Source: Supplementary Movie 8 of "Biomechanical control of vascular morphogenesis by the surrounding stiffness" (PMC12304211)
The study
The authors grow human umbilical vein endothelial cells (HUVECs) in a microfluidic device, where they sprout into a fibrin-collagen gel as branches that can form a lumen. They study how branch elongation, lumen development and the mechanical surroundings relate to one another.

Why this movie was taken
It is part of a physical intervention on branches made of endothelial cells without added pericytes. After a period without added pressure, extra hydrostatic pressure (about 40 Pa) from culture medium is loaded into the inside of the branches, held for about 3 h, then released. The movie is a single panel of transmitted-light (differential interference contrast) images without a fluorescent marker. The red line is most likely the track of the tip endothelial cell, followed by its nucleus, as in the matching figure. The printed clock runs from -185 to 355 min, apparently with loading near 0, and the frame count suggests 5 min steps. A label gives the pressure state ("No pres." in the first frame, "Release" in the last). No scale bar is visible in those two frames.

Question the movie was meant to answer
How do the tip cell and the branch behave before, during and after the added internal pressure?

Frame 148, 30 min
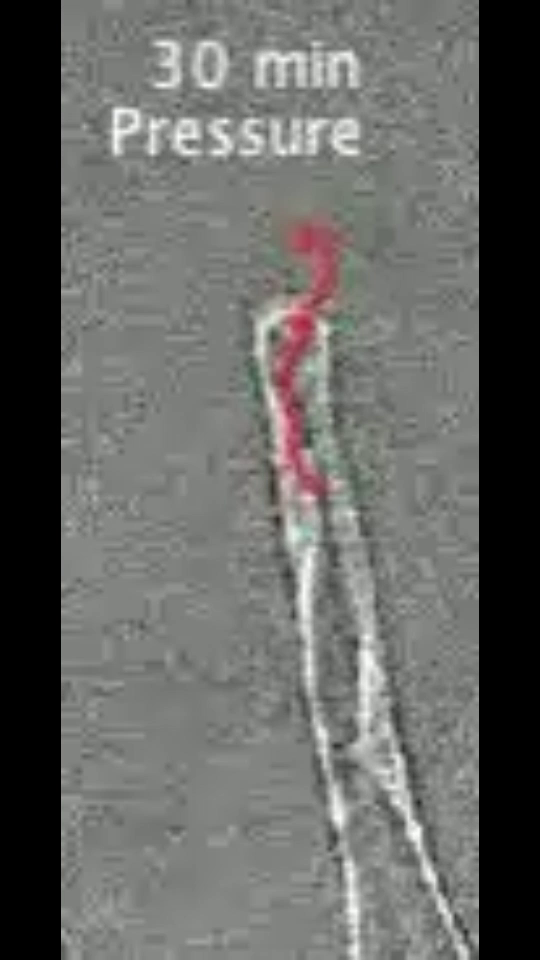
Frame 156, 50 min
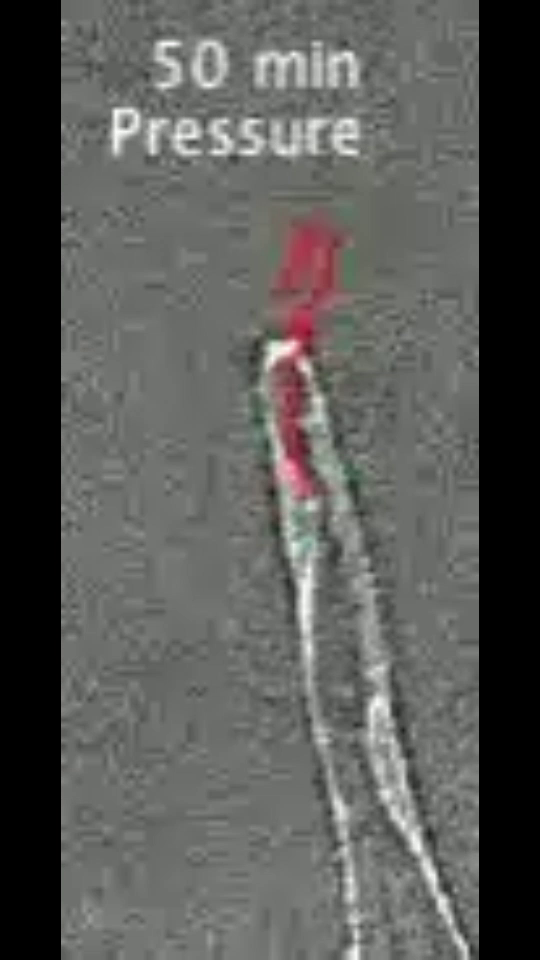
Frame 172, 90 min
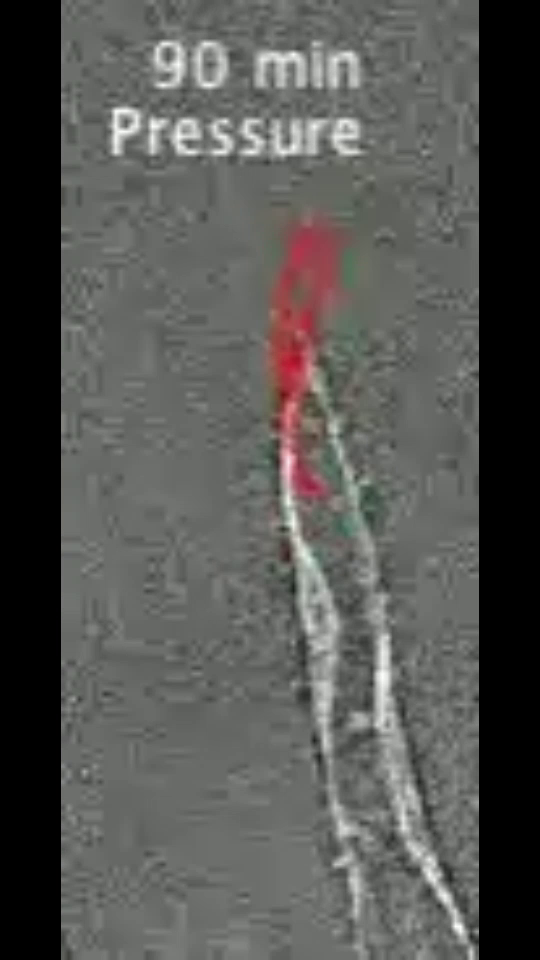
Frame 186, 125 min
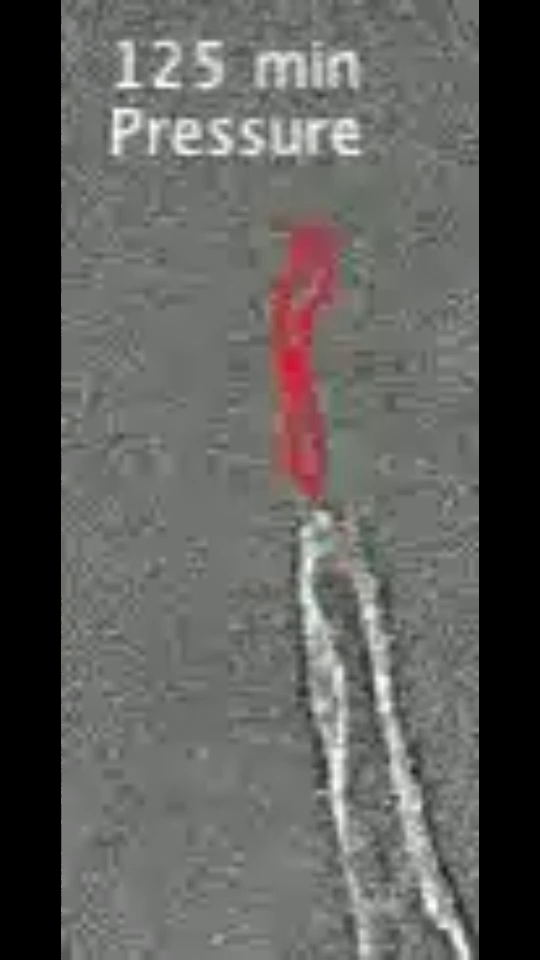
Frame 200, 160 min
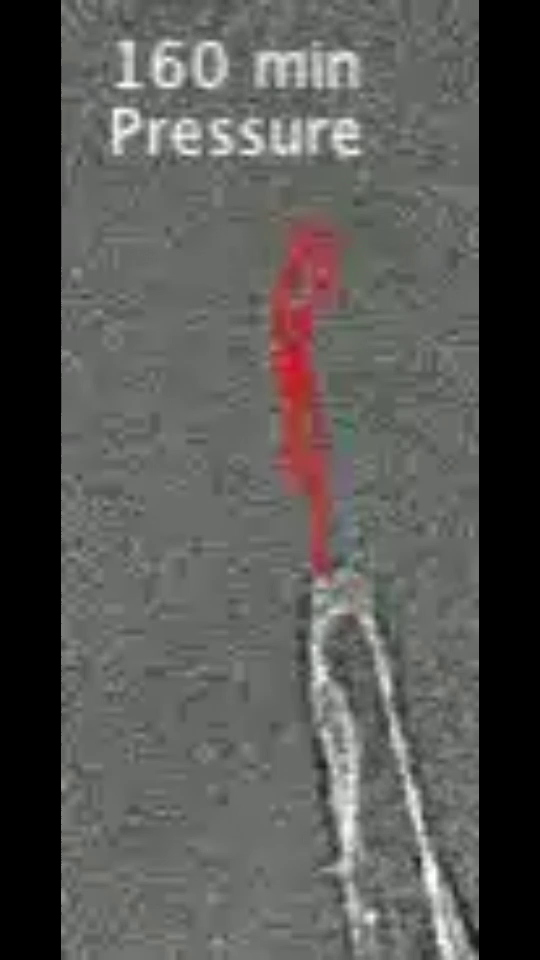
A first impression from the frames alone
The whole endothelial tube seems to slide baseward, not only the tip cell. The frames show several landmarks moving baseward while the tip retreats: the thick cell body in one wall, the thick follower cell in the opposite wall, and the sites where projections or bridges enter the lumen (about 30, 60, 75 and 90 min). By eye from the contact sheets, movement is largest at the tip, and the wall cell nearest it loses much of the same distance. Outer width hardly changes. Inference: the tube may slip or contract back as a sheet inside its gel sleeve, rather than a tip cell letting go of a fixed stalk. Retraction would then be collective, and the driver could be tension along the wall or loss of wall-gel adhesion. The notes treat these cell shifts mainly as individual migration.

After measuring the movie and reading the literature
Pressurised sprout shrinks mainly at its front
When extra fluid pressure makes a blood-vessel sprout shrink back, wall cell bodies behind the tip also move back, but the two walls do so at different times, and in a second sprout marks on one wall further back stay put, so the tube probably does not slide back as one piece.

Two limits come first. These films carry no nuclear, membrane or gel markers, so they cannot show whether a wall cell slides, is pulled or crawls; mechanism is untested. And only two pressurised branches were available.

During three hours of added internal pressure this branch shortens. The first reader suggested that the whole endothelial tube slides back. I straightened both walls and plotted wall thickness over time.

Part of the observation holds: both thick wall bodies end up nearer the base. One of the two keeps pace with the retreat. The left body stays still until about 60 min, then its distal edge moves 208 px by 180 min while the front moves 221 px, with a gap of 114 +/- 17 px. So the tip cell does not simply leave a static wall.

The other body does not behave like part of the same sheet. It had been moving toward the tip before loading, moved little until about 115 min (1.5 px/min over 75-115), then went baseward at 4.5 px/min, over twice the front's speed. A bridge across the lumen moved about half as far as the front by eye. Outer width rose on loading. The left body's basal edge moved before its distal edge, which would suit a crawling or spreading cell, but that is inference.

Movie 10, a second pressure cycle, has nearly steady debris. Its front retreats about 300 px, while a right-wall peak stays at 443-449 px in 12 of 13 samples from 10 to 130 min and another stays near 490 in most samples. The tip rounds into a bulb. Evidence there is not all one way: right-wall peaks are dense, the left body drifts slightly by 90-100 min, and a basal left-wall patch appears to move baseward. Without pressure, Movie 9's tip advances, and in Movie 6 a wall body moves tipward by itself (by eye).

My reading, at about 60%: shortening is mainly at the front, with wall cells moving at different times; a whole-tube slide is unlikely (about 12%) but not excluded.

The paper reports and plots the retraction at the branch end and tip cell; I did not open Supplementary Fig. 6 or 1d. Backward 'U-turn' cells in cohesive sprouts are known (PMC6594931), and pressure-induced loss of polarity is known (PMC9098626). What remains new is small: the timing of wall-body movement relative to a pressure-induced retreat.

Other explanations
A. Whole tube slides in a gel sleeve (first reader): about 12%. For: left body tracks the front; both bodies end more basal. Against: right body lags then overtakes in speed; bridge root moves about half as far; right-wall marks fixed in Movie 10 (1 of 1).
The next two are versions of the best reading and may both be true, so figures overlap.
B. A distal segment (tip plus first wall cell) comes back as a linked unit: about 35%. For: left gap stays 114 +/- 17 px; streaks parallel to the front in Movie 10. Against: only 1 of 2 wall bodies in Movie 8, and its basal edge moved first.
C. Wall cells migrate back individually: about 40%. For: different timing of the walls; right body reverses; a wall body moves tipward independently without pressure in Movie 6 (by eye, 1 movie). Against: close left-wall/front match.
D. Tip cell alone lets go of a fixed stalk: about 8%. Against: left body moves 208 px.
E. Drift, focus or red overlay explains the movement: about 5%. Against: walls move at different times; Movie 10 debris steady. Movie 8 drift itself not measurable.
F. A moving thickening is not the same cell throughout: about 15-20%; untestable here.

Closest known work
Nearest: PMC6594931 (opened, passages). Same: endothelial cells in cohesive sprouts turn and go back to the base (4, 6, 3, 5, 6 'U-turn' cells in five branches), backward speeds about 7-25 um/h. Different: aortic explants, no imposed pressure, labelled nuclei. Our bodies: about 20 um/h (left) and about 45 um/h (right, fast phase), if 6 px/um holds.
PMC9098626 (opened, passages): same chip type; intraluminal pressure suppresses elongation through EC stretching, and front-rear polarity is random at 24 h but not 1 h. Passages read do not describe wall displacement.
PMC12304211 (source, opened): same retraction, measured at branch end and tip cell.
PMC6863948, PMC8044977: abstracts only in search results; not the same measurement.
Left as new: the timing of wall-body movement relative to the retracting front under pressure, in two branches.

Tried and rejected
Gel drift by patch correlation in Movie 8: too noisy. Full velocity profile by windowed correlation: zero-biased on smooth walls and contaminated by the red overlay. Right-body automatic edges before 50 and at 65-70 min, left lower edge after 155 min, and front detection before loading: unreliable, not used. Movie 9 as a wall-body control: not resolved. Not run: the same wall tracking in Movie 6 (viewed by eye only); a chance-level test for the Movie 10 right-wall peaks. No tool calls remained for either.

